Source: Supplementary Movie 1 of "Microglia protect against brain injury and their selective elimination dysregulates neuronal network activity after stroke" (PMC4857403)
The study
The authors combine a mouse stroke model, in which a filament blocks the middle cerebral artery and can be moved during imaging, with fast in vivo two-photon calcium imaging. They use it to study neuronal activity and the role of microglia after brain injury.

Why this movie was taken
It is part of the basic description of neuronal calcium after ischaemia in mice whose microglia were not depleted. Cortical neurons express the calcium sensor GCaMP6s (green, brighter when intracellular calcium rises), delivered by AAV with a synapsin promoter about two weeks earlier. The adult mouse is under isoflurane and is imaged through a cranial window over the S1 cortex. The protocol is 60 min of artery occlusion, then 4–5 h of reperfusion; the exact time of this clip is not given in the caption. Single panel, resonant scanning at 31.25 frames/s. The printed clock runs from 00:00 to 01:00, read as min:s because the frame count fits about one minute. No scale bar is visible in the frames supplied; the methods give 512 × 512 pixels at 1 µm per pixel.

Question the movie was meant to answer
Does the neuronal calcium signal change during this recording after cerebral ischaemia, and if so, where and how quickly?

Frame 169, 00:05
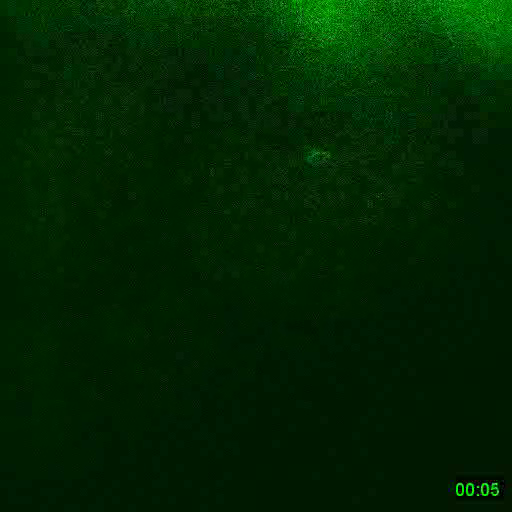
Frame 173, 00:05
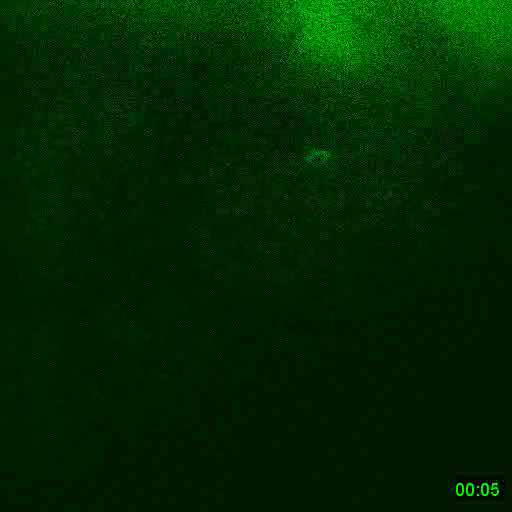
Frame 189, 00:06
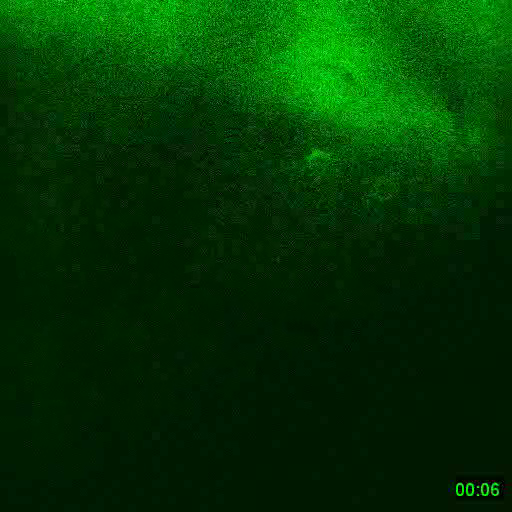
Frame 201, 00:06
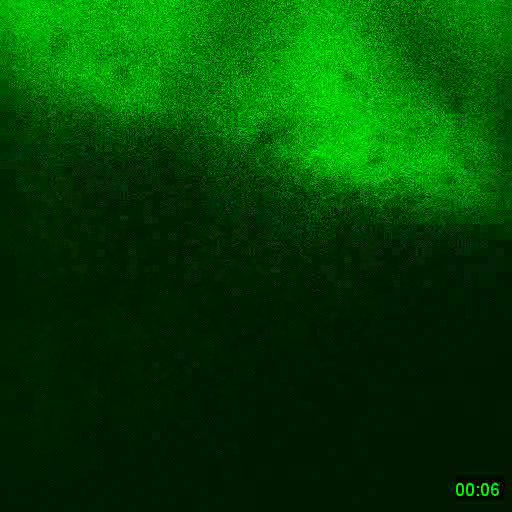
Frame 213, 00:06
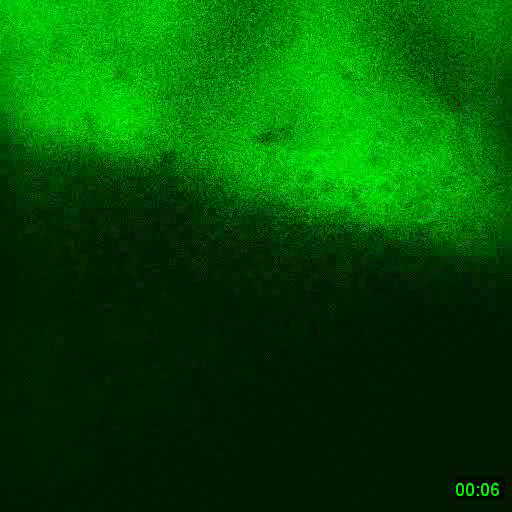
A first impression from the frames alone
A sparse set of neurons loads with calcium before the wave, and the first of them behaves differently from the later ones. Seen: isolated somata light up while the neuropil around them is at baseline. The first leads by about 100 µm and close to a second. Later ones lead by roughly 30-60 µm and a few tenths of a second. The second leader becomes the brightest soma and the dimmer-half leader also stays conspicuous to the end, but no comparably bright soma is obvious later at the site of the first leader. So high sensor content or sharp focus may explain some leaders but explains the first one poorly. Inference: there may be two groups, cells driven early through synapses or long axons from already depolarised tissue, and cells that simply reach threshold at low extracellular potassium. The apparently shrinking lead could mean that synaptic drive matters most at entry, but there are only four or five cells.

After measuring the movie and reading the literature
One neuron lights up before the stroke wave
As a wave of cell depolarisation crossed a mouse's cortex after a stroke, one dim, ordinary-looking nerve cell began filling with calcium more than half a second before the tissue around it, while almost all of about 94 other cells in view lit up together with their surroundings.

The tests that would settle cause, namely cell labels, receptor or channel block and repeated waves over the same cells, cannot be run here. In the only other testable wave, induced by KCl, no leader appeared (0 of 1).

The movie shows a spreading depolarisation crossing mouse cortex after stroke at about 121 px/s. One cell clearly precedes it. At x 318, y 154 a soma-sized crescent starts to brighten at frame 149-153 and more than triples by frame 189, while its surround at first barely moves. It leads its annulus by about 0.77 s at 10%, 0.68 s at 20% and 0.3 s at half-rise, the largest interior lead in the field.

How many others lead? I listed 94 somata blind, using post-front images only, and compared them with 400 random sites. At 20%, 1 of 94 exceeded every control (0.23 s, near 184,415); at 10%, 2 of 94. The first leader was too dim for that list and is added by hand: 2 of 95. The remaining 'leaders' are at or within control scatter. The later brightest soma leads by only 0.04-0.07 s and lags at half-rise; it was brighter at rest.

The first reader saw no comparable bright cell at the first site. After drift correction there is a thin ring with a dark centre, a dim neuron. It stood out because everything around was still dark. High sensor content therefore does not explain it.

Measurements against my reading: only the upper edge lit early, so a dendrite or overlying cell is possible; the nearest blind spot, 14 px away, does not lead; and among the 94 somata the lead correlates with late brightness (Spearman 0.34, p 0.0008), though not with resting or plateau brightness. Brightness or focus may thus explain many small leads. The video is compressed and retained at 0.128 s steps. The microglia-depleted KCl wave was uninformative.

The best account is that one neuron entered the known pre-depolarisation excitation earlier than its neighbours. Early loading is seen; firing, drive and cell type are untested. Two groups cannot be drawn from one outlier, and the two leaders lie at opposite ends of the field, so a steadily shrinking lead is unsupported.

Pre-wave excitation lasting seconds is established by electrophysiology, and interneurons fire early where waves are started. The source text and figures that I saw do not report leading cells; Fig. 2e seems to plot two other somata at a scale too coarse to show leads. What is left is a single imaged example of a known phenomenon.

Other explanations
(1) Sensor content or focus. For: lead at 20% correlates with late brightness over 94 blind somata (Spearman 0.34, p 0.0008); in the hand-picked set without leader 1, with plateau excess (0.62, p 0.02, partly circular). It accounts for 'leader 2'. Against: no correlation with resting brightness (-0.13, p 0.21) or plateau excess (0.15, p 0.15) in the blind set; leader 1 itself is dim (resting excess 0.4, late excess 3-14 depending on ROI). About 5-10% for leader 1; probably a substantial part of the small leads.

(2) Two discrete groups. For: leader 1 (0.67-0.69 s) is three times the next (0.23 s). Against: n = 1. Not testable; about 12%.

(3) Focus shift or tissue deformation. For: slow drift exists. Against: ramp far faster than drift; soma remains at the site. About 5%.

(4) Compression or display. For: blocky quiet zones. Against for leader 1: about 10 consecutive retained frames, later ring. Under 5% for leader 1; likely for leads of 0.1 s or less.

(5) Chance spontaneous burst or dendrite or overlying cell at the crescent. No earlier burst in retained frames; the crescent shape leaves the second open. About 10-15%.

(6) Lead shrinking because synaptic drive matters at entry: not supported; one large early lead, near zero next, then 0.23 s late. The two 20% leaders are at opposite ends of the field.

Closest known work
Nearest, opened by keyword: PMC13072004 (2026). Cortical neurons in rat in vivo show a few-seconds-long pre-SD excitation, attributed there to Grafstein, with transient firing rise, gradual depolarisation and block; all its recorded single units did so, including a putative interneuron. Same: excitation seconds before SD. Differs: electrophysiology, single sites; the passages read do not rank cells against an imaged front. Left as new: one imaged soma loading calcium 0.7 s before its own neuropil in a post-stroke SD.

PMC8553565 (2021, opened by keyword): at an optogenetic CSD initiation site in slices GABAergic cells fire about 60 s and pyramidal cells about 3 s before. Initiation, not propagation.

PMC6462485 (2019, opened by keyword): PV then SST interneurons active ahead of ictal wavefronts in slices; seizure, not SD.

PMC6594042 and PMC7262908, opened by keyword: imaged CSD calcium waves; no leading cells in passages read; the second at one frame per 3 s.

From memory, unchecked: Herreras on firing ahead of hippocampal SD (search in a check did not find it).

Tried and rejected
Leader 2 as early responder: rejected. Four or five leaders: narrowed to 2 of 95 at 20% after a blind soma list and 400 control sites. 'No soma at leader 1's site': rejected, dim ring. Resting sensor brightness as cause of leader 1: rejected; late brightness does correlate with small leads. Shrinking lead: not supported. Leads at (455,89) and (443,301): vanish at 20%. KCl movie: no leader, injected controls recovered. Depleted KCl movie: failed on drift and weak signal. Fast playback: not supported; Fig. 2e labels at 20, 20.7 and 72 s fit a constant 12 s offset, the 18 s label is off by about 0.8 s (inference).

